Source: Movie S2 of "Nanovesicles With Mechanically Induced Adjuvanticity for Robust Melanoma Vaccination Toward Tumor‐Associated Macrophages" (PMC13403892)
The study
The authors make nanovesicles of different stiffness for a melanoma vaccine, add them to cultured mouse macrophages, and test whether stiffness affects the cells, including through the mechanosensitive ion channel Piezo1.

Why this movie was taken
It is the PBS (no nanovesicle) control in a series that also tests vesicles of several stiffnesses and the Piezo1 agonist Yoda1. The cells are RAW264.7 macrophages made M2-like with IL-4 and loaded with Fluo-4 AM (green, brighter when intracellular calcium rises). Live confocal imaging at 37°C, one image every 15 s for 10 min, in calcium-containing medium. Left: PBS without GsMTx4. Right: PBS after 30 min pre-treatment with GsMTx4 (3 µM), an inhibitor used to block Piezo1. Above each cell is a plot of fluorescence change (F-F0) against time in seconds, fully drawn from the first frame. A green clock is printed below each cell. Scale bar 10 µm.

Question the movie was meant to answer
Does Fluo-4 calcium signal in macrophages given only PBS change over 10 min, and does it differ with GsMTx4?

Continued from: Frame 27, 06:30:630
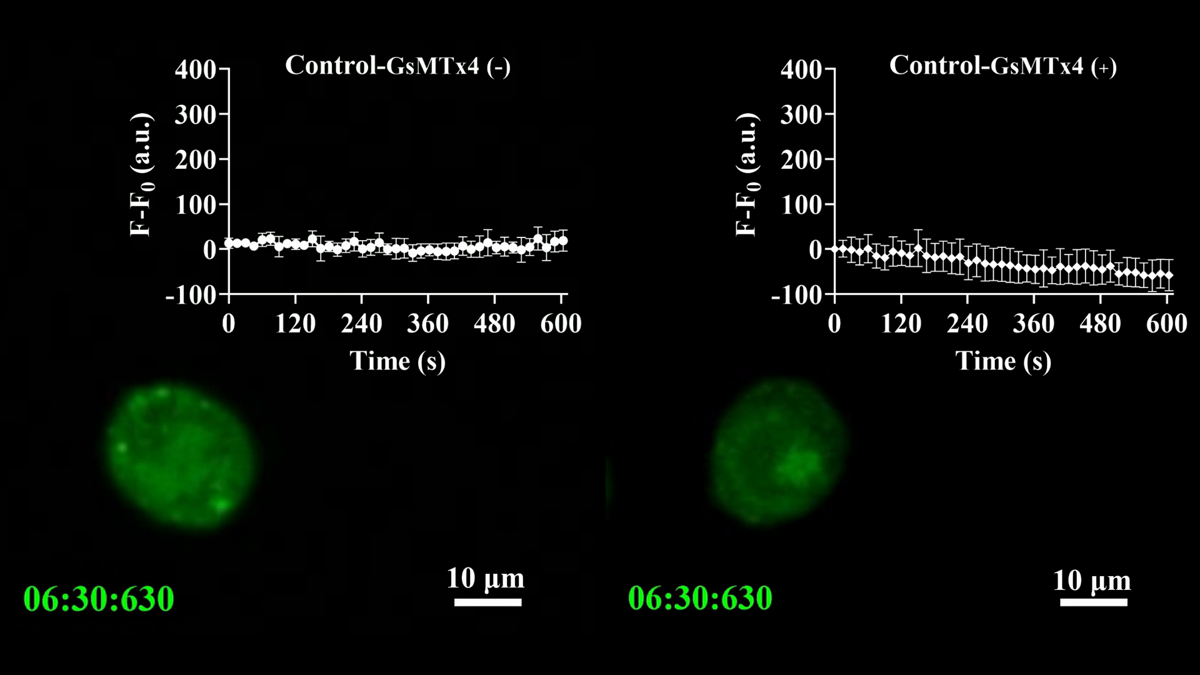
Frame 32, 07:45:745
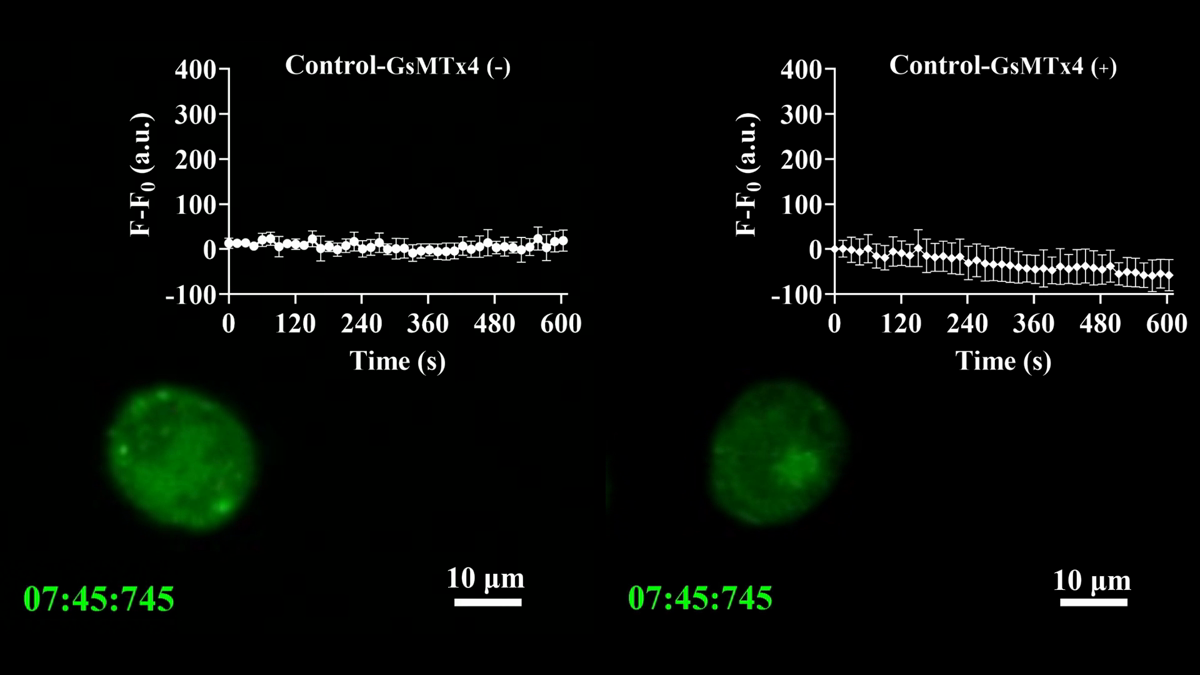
Both macrophages hold their calcium near rest from 6 min 30 s to 7 min 45 s, with no Fluo-4 wave or clear cell-wide rise in either. The untreated trace climbs by about 20 units, from just below zero to near +12, and this cell brightens by about 3%. That regains roughly the trace's starting level and gives no sign of sustained Piezo1 entry.

The GsMTx4 trace hovers near −40 and ends slightly higher than it began, while the treated cell itself is a few percent dimmer at most. Steady bleaching or dye loss alone would not predict the trace's pause, so small focus changes or resting-calcium fluctuations probably overlie any slow loss. Because the untreated trace rises more, the gap between conditions widens by perhaps 10 units, but that is still within the size of earlier blips and cannot be assigned to channel block.

The GsMTx4 cell gains a small bright spot at its margin from about 7 min 15 s, beside a faintly darker pocket. It has lasted for several samples, far longer than a calcium puff, so a dye-filled vesicle or membrane fold entering the focal plane is the likelier cause. The patch and the untreated cell's three remaining clear spots keep their places, while the spot that was fading is now barely distinguishable.

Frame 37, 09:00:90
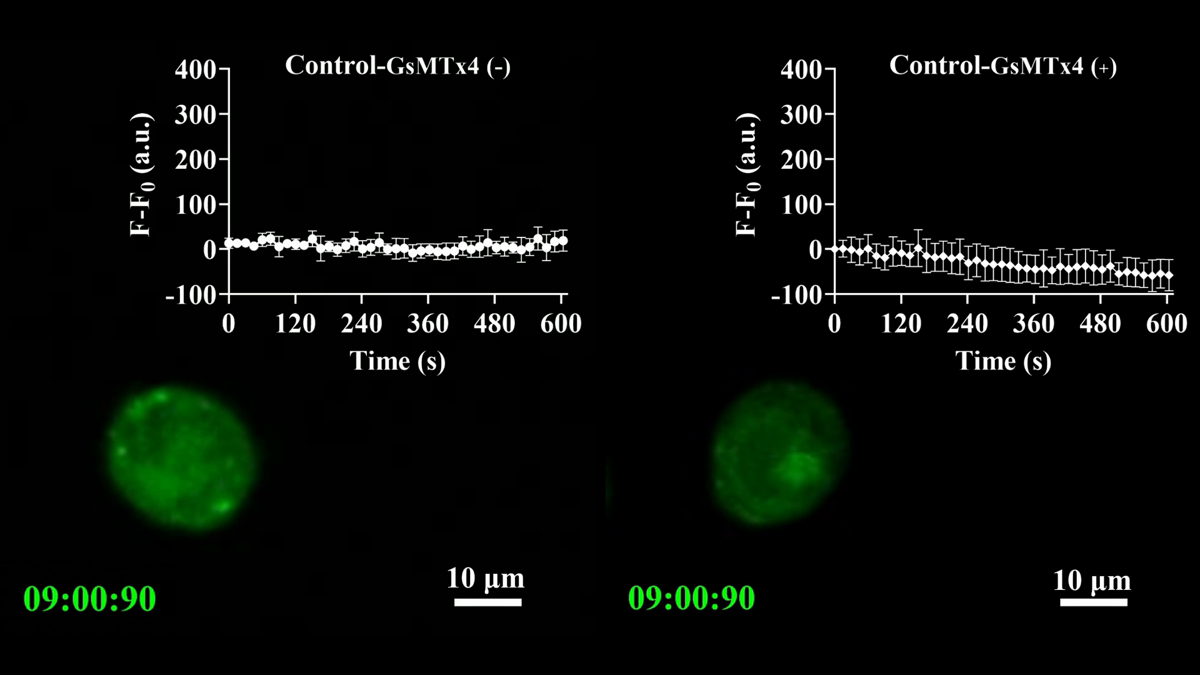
Both macrophages still keep calcium entry and removal in apparent balance at 9 min, with no Fluo-4 rise or wave in either cell. The untreated trace slips from near +12 to about +3 and this cell dims by about 4%, so the small recovery by 7 min 45 s did not build into sustained Piezo1 entry or store release.

The GsMTx4 trace resumes its decline, mostly in one step of about 15 units near 510 s, and then holds near −50. This cell dims by about 4% at that step. Bleaching would normally act gradually, so a small focus shift or sampling noise probably contributes. Both traces fall by roughly 10 units overall, leaving the gap between conditions almost unchanged and adding no evidence for channel block.

The treated cell's new marginal spot is brightest at 8 min 15 s and has gone by 9 min, after about a minute and a half, while two small spots on the opposite margin become a little clearer. Turnover this slow fits dye-filled vesicles or folds moving through the focal plane rather than calcium puffs. The off-centre patch and the untreated cell's three clear spots remain in place.

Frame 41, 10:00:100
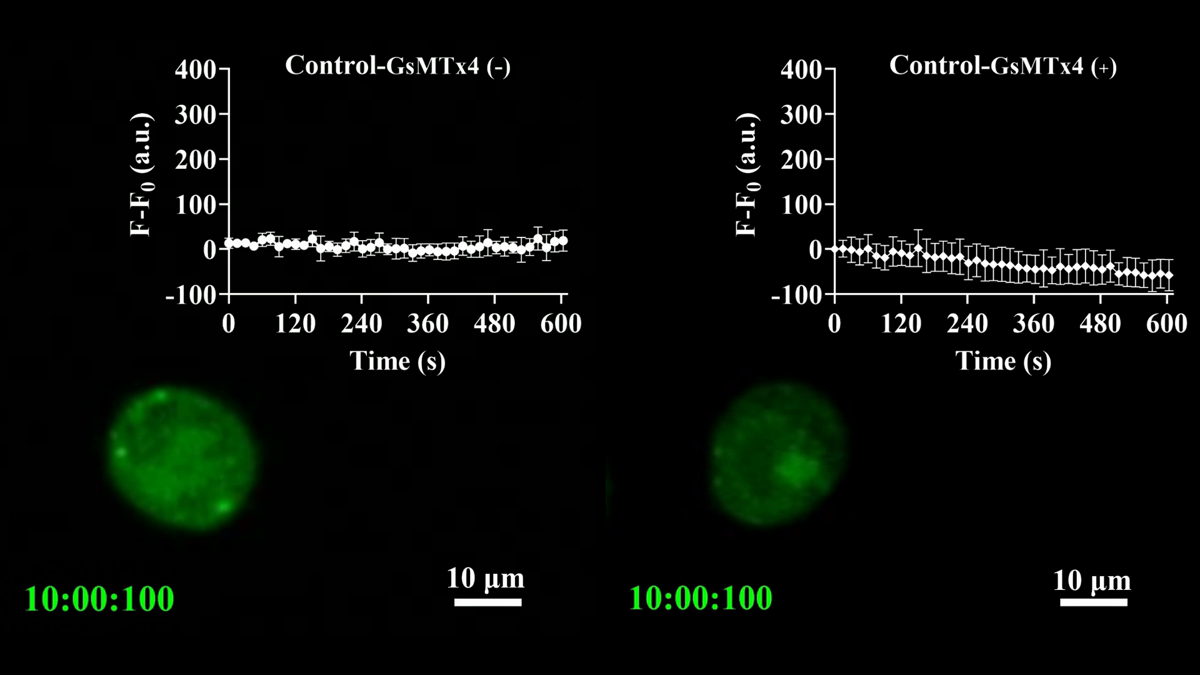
Both macrophages finish the 10 min without a Fluo-4 wave or cell-wide surge, so PBS alone triggers no visible sustained entry through Piezo1 or store release. The untreated trace jumps to about +23 near 555 s, falls back within one sample and ends near +19, slightly above where it began. This cell follows, brightening by about 5% and then falling back, and ends within about 4% of its starting brightness with three clear marginal spots. Its outline is also rounder: the former corner now lies nearly 2 µm closer to the centre than at time zero.

The GsMTx4 trace ends near −60, with error bars still below zero, and its cell is about a quarter dimmer than at the start. The loss is uneven: typical cytoplasm is down about 30%, the off-centre patch only about 11%. Bleaching or a lamp change acting equally everywhere would dim both by the same fraction, so it cannot be the whole cause. Reduced resting entry under GsMTx4 fits a mainly cytosolic fall, as do dye leaking from the cytosol while dye in organelles stays, or focus drift; this dye cannot separate them. The decline is slow, so it does not by itself show that Piezo1 was open at rest.

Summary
Macrophages keep cytosolic calcium low by matching inward leak through channels such as Piezo1 with export and ER uptake. Fluo-4 reports shifts in that balance. In both macrophages, no large cell-wide rise or wave appeared from 0 to 10 min, so PBS and handling set off no visible sustained entry or store release. The untreated trace stayed between about −8 and +23 units, dipping between 5 min and 6 min 45 s and recovering to about +19 by 10 min. Its small bumps are matched sample by sample by this cell, as swings of up to about 10% that reverse at once. The GsMTx4 trace drifted from zero to about −30 at 4 min 30 s, −48 at 6 min 30 s and −60 at the end, and its cell lost about a quarter of its brightness. Its off-centre patch persisted.

The untreated cell also rounded up. Its blunt corner drew in by about 1.3 µm in the first 2 min and by nearly 2 µm overall. Some of its marginal spots faded, leaving three clear ones.

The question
The movie answers this partly. With PBS alone, Fluo-4 signal shows no sustained change: the untreated cell ends within about 4% of its starting brightness, and its trace ends near where it began. With GsMTx4, signal falls slowly, seen in the dimmer cell and in error bars that mostly lie below zero from 5 min 30 s. The conditions therefore differ modestly, but not through any calcium rise that GsMTx4 blocked. The quiet is not for want of sensitivity: in the companion Yoda1 movie the trace climbs by about 800 units within 2 min without GsMTx4. One cell shown per condition, undefined error bars, an unexplained baseline offset, a non-ratiometric dye and 15 s sampling prevent assigning the difference to Piezo1 or excluding brief signals.

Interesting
First, the GsMTx4 cell's cytoplasm dims by about 30%, its off-centre patch by only about 11%. The patch could be dye in organelles, with calcium or dye falling mainly in the cytosol. Uniform bleaching does not explain the contrast; I am fairly sure of the difference, not of its cause. ER, mitochondrial and nuclear markers with a ratiometric dye could test this.

Second, the untreated cell draws in its corner, mostly by 2 min, while individual marginal spots fade between about 2 and 6 min. In the GsMTx4 cell a marginal spot comes and goes between about 7 min 15 s and 9 min. Folds or small protrusions may be retracting, or dye-filled vesicles crossing the focal plane. I am fairly sure of the changes, but not of their cause. The corner moves without any lasting calcium rise, so any channel opening it caused stayed small or brief. Z-stacks with a membrane dye and an endosome marker would separate these; faster imaging would test for local calcium signals.

Third, signal declines lastingly only with GsMTx4. In the companion movie with PEAMP vesicles, the GsMTx4 trace also falls to about −40, which suggests the drop is not peculiar to this cell. Tonic entry through GsMTx4-sensitive channels might support resting calcium, but dye leakage or focus drift could explain it; my confidence is low. Piezo1 knockout with and without GsMTx4, removal of external calcium, and a calcium-insensitive co-loaded dye would distinguish them.

